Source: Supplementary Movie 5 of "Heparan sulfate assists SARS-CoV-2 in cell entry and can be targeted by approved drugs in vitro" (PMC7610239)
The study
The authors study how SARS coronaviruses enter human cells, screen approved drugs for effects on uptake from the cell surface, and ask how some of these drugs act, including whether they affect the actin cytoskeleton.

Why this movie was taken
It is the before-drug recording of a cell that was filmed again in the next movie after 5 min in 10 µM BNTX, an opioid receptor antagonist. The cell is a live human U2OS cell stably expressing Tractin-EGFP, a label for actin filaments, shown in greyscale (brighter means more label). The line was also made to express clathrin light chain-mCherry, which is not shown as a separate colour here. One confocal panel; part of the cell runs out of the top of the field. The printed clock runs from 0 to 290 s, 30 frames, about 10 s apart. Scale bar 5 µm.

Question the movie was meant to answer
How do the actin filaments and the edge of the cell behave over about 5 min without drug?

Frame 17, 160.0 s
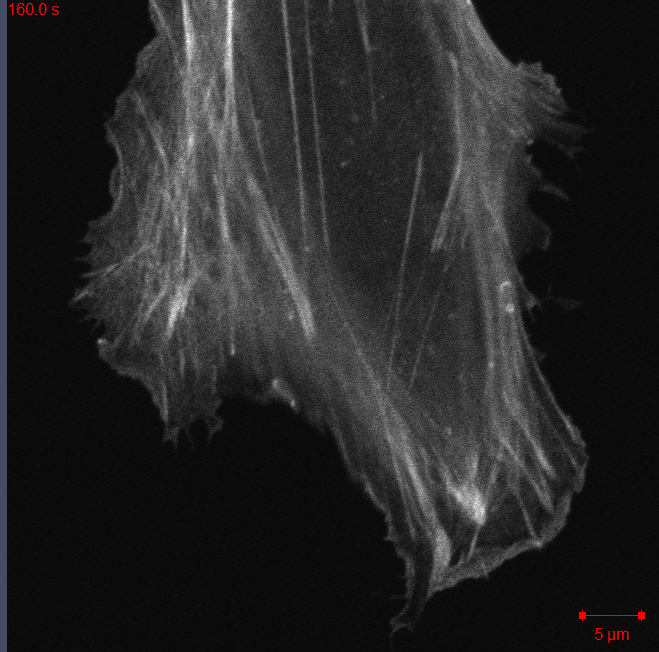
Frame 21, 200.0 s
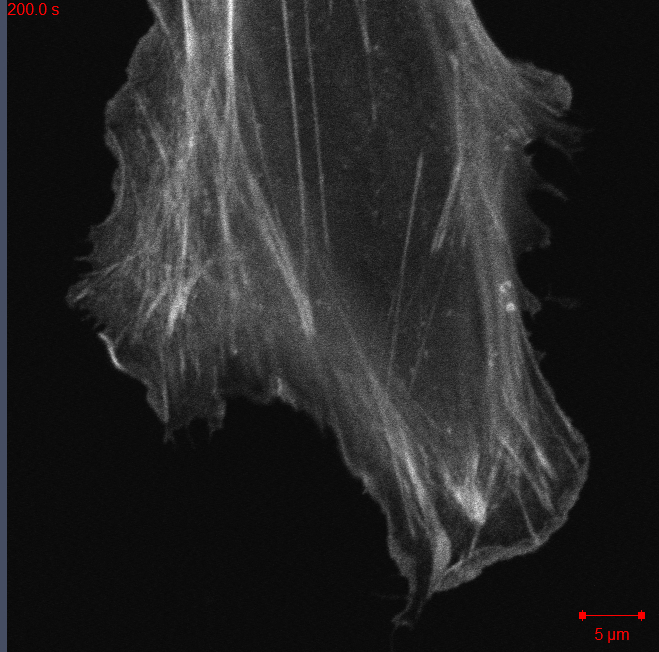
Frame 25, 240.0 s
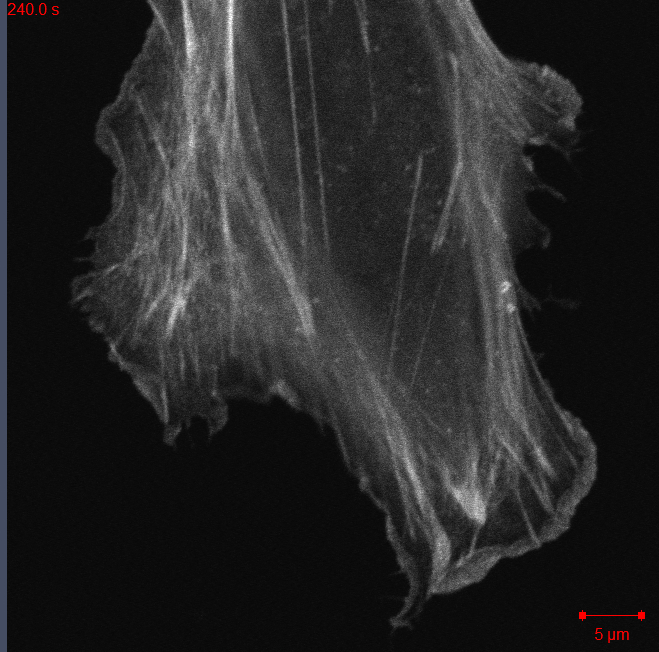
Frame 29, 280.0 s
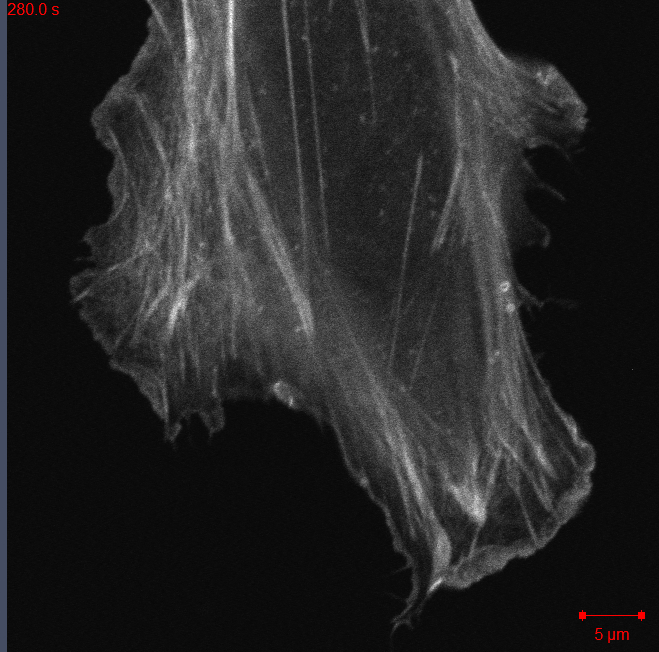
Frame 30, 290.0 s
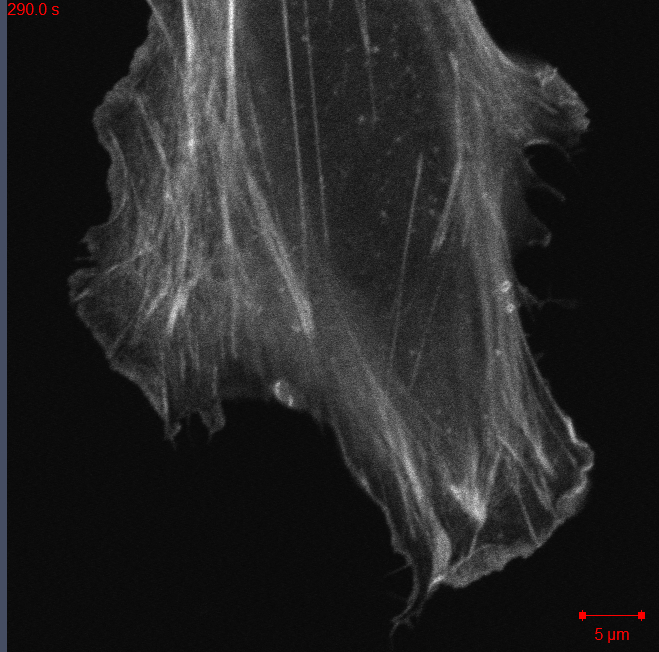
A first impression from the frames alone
Protrusion appears to switch to withdrawal through a dense, narrow actin line lying along the edge, at separate sites. Seen: at the two-spiked lobe's corner a compact actin spot is followed by a thin dense line along the margin as the edge draws in; the line fades over about 30-40 s and a thin new sheet appears in front. At the lower lobe's shoulder a dense line sharpens as the smooth, widened rim becomes notched and draws in. Known: poorly attached lamellipodia can lift into ruffles, and contractile arcs can form at edges during withdrawal. Inference: both sites may share one switch, either a fold seen edge-on or a condensed, possibly contractile, edge bundle. The second event is not followed to its end, so the full sequence is complete at only one site.

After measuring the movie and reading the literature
Withdrawing cell edges bunch actin into bright lines
At three places on one undrugged cell, a thin actin sheet that had stopped advancing drew in while a bright actin line about half a micrometre wide appeared along it, probably an ordinary ruffle, although this movie cannot tell a fold from a contracting bundle.

What cannot be settled comes first: there is no z-stack, membrane marker or myosin label, so the cause of these lines is inferred.

The lines themselves are seen at 3 of 3 named sites on one undrugged U2OS cell. Thin actin sheets at its edge advance and draw back by about a micrometre or less. At the corner of the two-spiked lobe a spot appears at 150-160 s and extends into a line about 0.5 µm wide, 2.5 to 3.9 times brighter than the edge was. It fades by 260 s, after a faint new sheet has appeared outside it. The lower lobe's shoulder and the place where its rim meets the point begin the same sequence late, brightening 1.4 to 2.4 times, but the movie ends first. Drift, saturation and fading do not explain them.

The line is not shown to switch the edge from advance to withdrawal. In 15 strips across the three sites, brightening followed the start of withdrawal in 13, shared its frame in 2 and led in none. Nor does every withdrawal have one: 3 of 16 detected withdrawals brightened strongly, about what random windows give, and the lower rim drew in twice with no clear line, although one of ten strips there brightened 1.64-fold.

The best reading, about even odds, is ordinary ruffling: a poorly held sheet lifts or crumples as it draws in. At the rim-point site, and on a stretch beside the shoulder, the sheet outside the line blurs and dims, as if leaving the focal slice. But on the lines at the corner and shoulder the outer edge stays sharp, so only 1 of 3 named sites carries this sign. Light at the shoulder is gathered rather than gained, in 5 of 5 strips. At the corner all 5 strips gain light, by 2 to 72% depending on strip and margin, and the rim-point result is mixed. A contractile bundle therefore remains a serious rival, and local recruitment of actin at the corner is possible.

The full sequence repeats in 0 of 5 other movies opened; the drug-treated recording of the same cell has only a loosely similar bright ring. The paper names membrane ruffling as what this movie has and the drug movie lacks, and its Figure 4g appears to show this cell, but it does not describe the lines; Figure S3c,d shows other cells. A review already describes edges folding backward in under a minute and ties ruffles to poor adhesion, and retracting ruffles have been followed by kymograph. What remains new is only a set of measurements from three sites on one cell.

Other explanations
1. Contractile condensation of lamellipodial actin into an edge bundle, about 30%. For: sharp edge at A and B, narrowing, straight or concave chord at A in f22-24, new sheet in front afterwards. Against: at A it fades in place in 30-40 s and leaves no lasting arc moving inward; blurred sheet at C and B2. Myosin untested.
2. Local recruitment or new assembly of actin as a main cause, about 15%, chiefly at A. For: light gain in 5 of 5 strips at A. Against: no gain in 5 of 5 strips at B and a mixed result at C; Tractin reports label, not assembly.
3. Focus, bleaching or display change over the whole field, under 3%. Against: stable brightness, no drift, sites local and at different times.
4. A shared switch that triggers withdrawal (a separate question; about 5%). The tests that could be run came out against it: the line led withdrawal in 0 of 15 strips; only 3 of 16 detected withdrawals brightened over 1.6-fold against 20% of random windows, and one of the 3 lies on the flank with bright puncta. The detector did find A (3.45) and B (2.1); it missed C as a withdrawal. Two lower-rim withdrawals had no clear line (9 of 10 strips 1.0-1.24-fold, one 1.64-fold), and many brightenings came without withdrawal.

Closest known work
Nearest, PMC11507850 (opened): review of membrane ruffles; leading-edge membrane folds or creases backward, near the periphery, within 1 min, linked to inefficient lamellipodium adhesion. Same place, form and time scale; it gives no edge position against Tractin brightness.
PMC12752515 (opened): retracting lamellipodial ruffles in MDA-MB-231 followed by kymograph; Rap2 accumulates on the ruffle as it retracts. Same cycle, different marker and cell line.
PMC7239657 (opened): restates that some lamellipodia are prone to lifting rearward during ruffling.
PMC3718327 (opened): U2OS transverse arcs assemble from short bundles generated at the lamellipodium; relevant to rival 1.
PMC2797395 (opened): myosin IIA retracts lamellipodia and is needed for arcs; relevant to rival 1.
PMC8553091, PMC5256887 (search abstracts only): arcs from network condensation.
From memory, a lead only: arcs formed from lamellipodial actin during edge retraction; not found by my search.
What is left as new: only the numbers from three sites on one cell; no new kind of event.

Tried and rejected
Claim in my first draft that total light is essentially conserved at all sites: withdrawn for A after the tighter strip test, and not settled at C. Strong-sounding lifting claim: narrowed, because edge blur is seen at C and B2 but not on the A and B lines. Whole-contour velocity/intensity correlation: at most 0.11 in size in this movie, dominated by fibre ends and static reference points, so not used as evidence of absence. Census against random windows: no enrichment here (3/16 versus 20%); movie 6 gave 14/32 versus 19%, which goes in favour of an association there, but the drug strips the lower rim and fibre ends enter the band, so I do not count it as repetition. Movie 1: no withdrawal events; its pixel scale was assumed. Part of the printout of a check (earlier no-line cycles at B and B2) was cut off and is not counted. Drift, saturation, bleaching and repeated frames rejected.

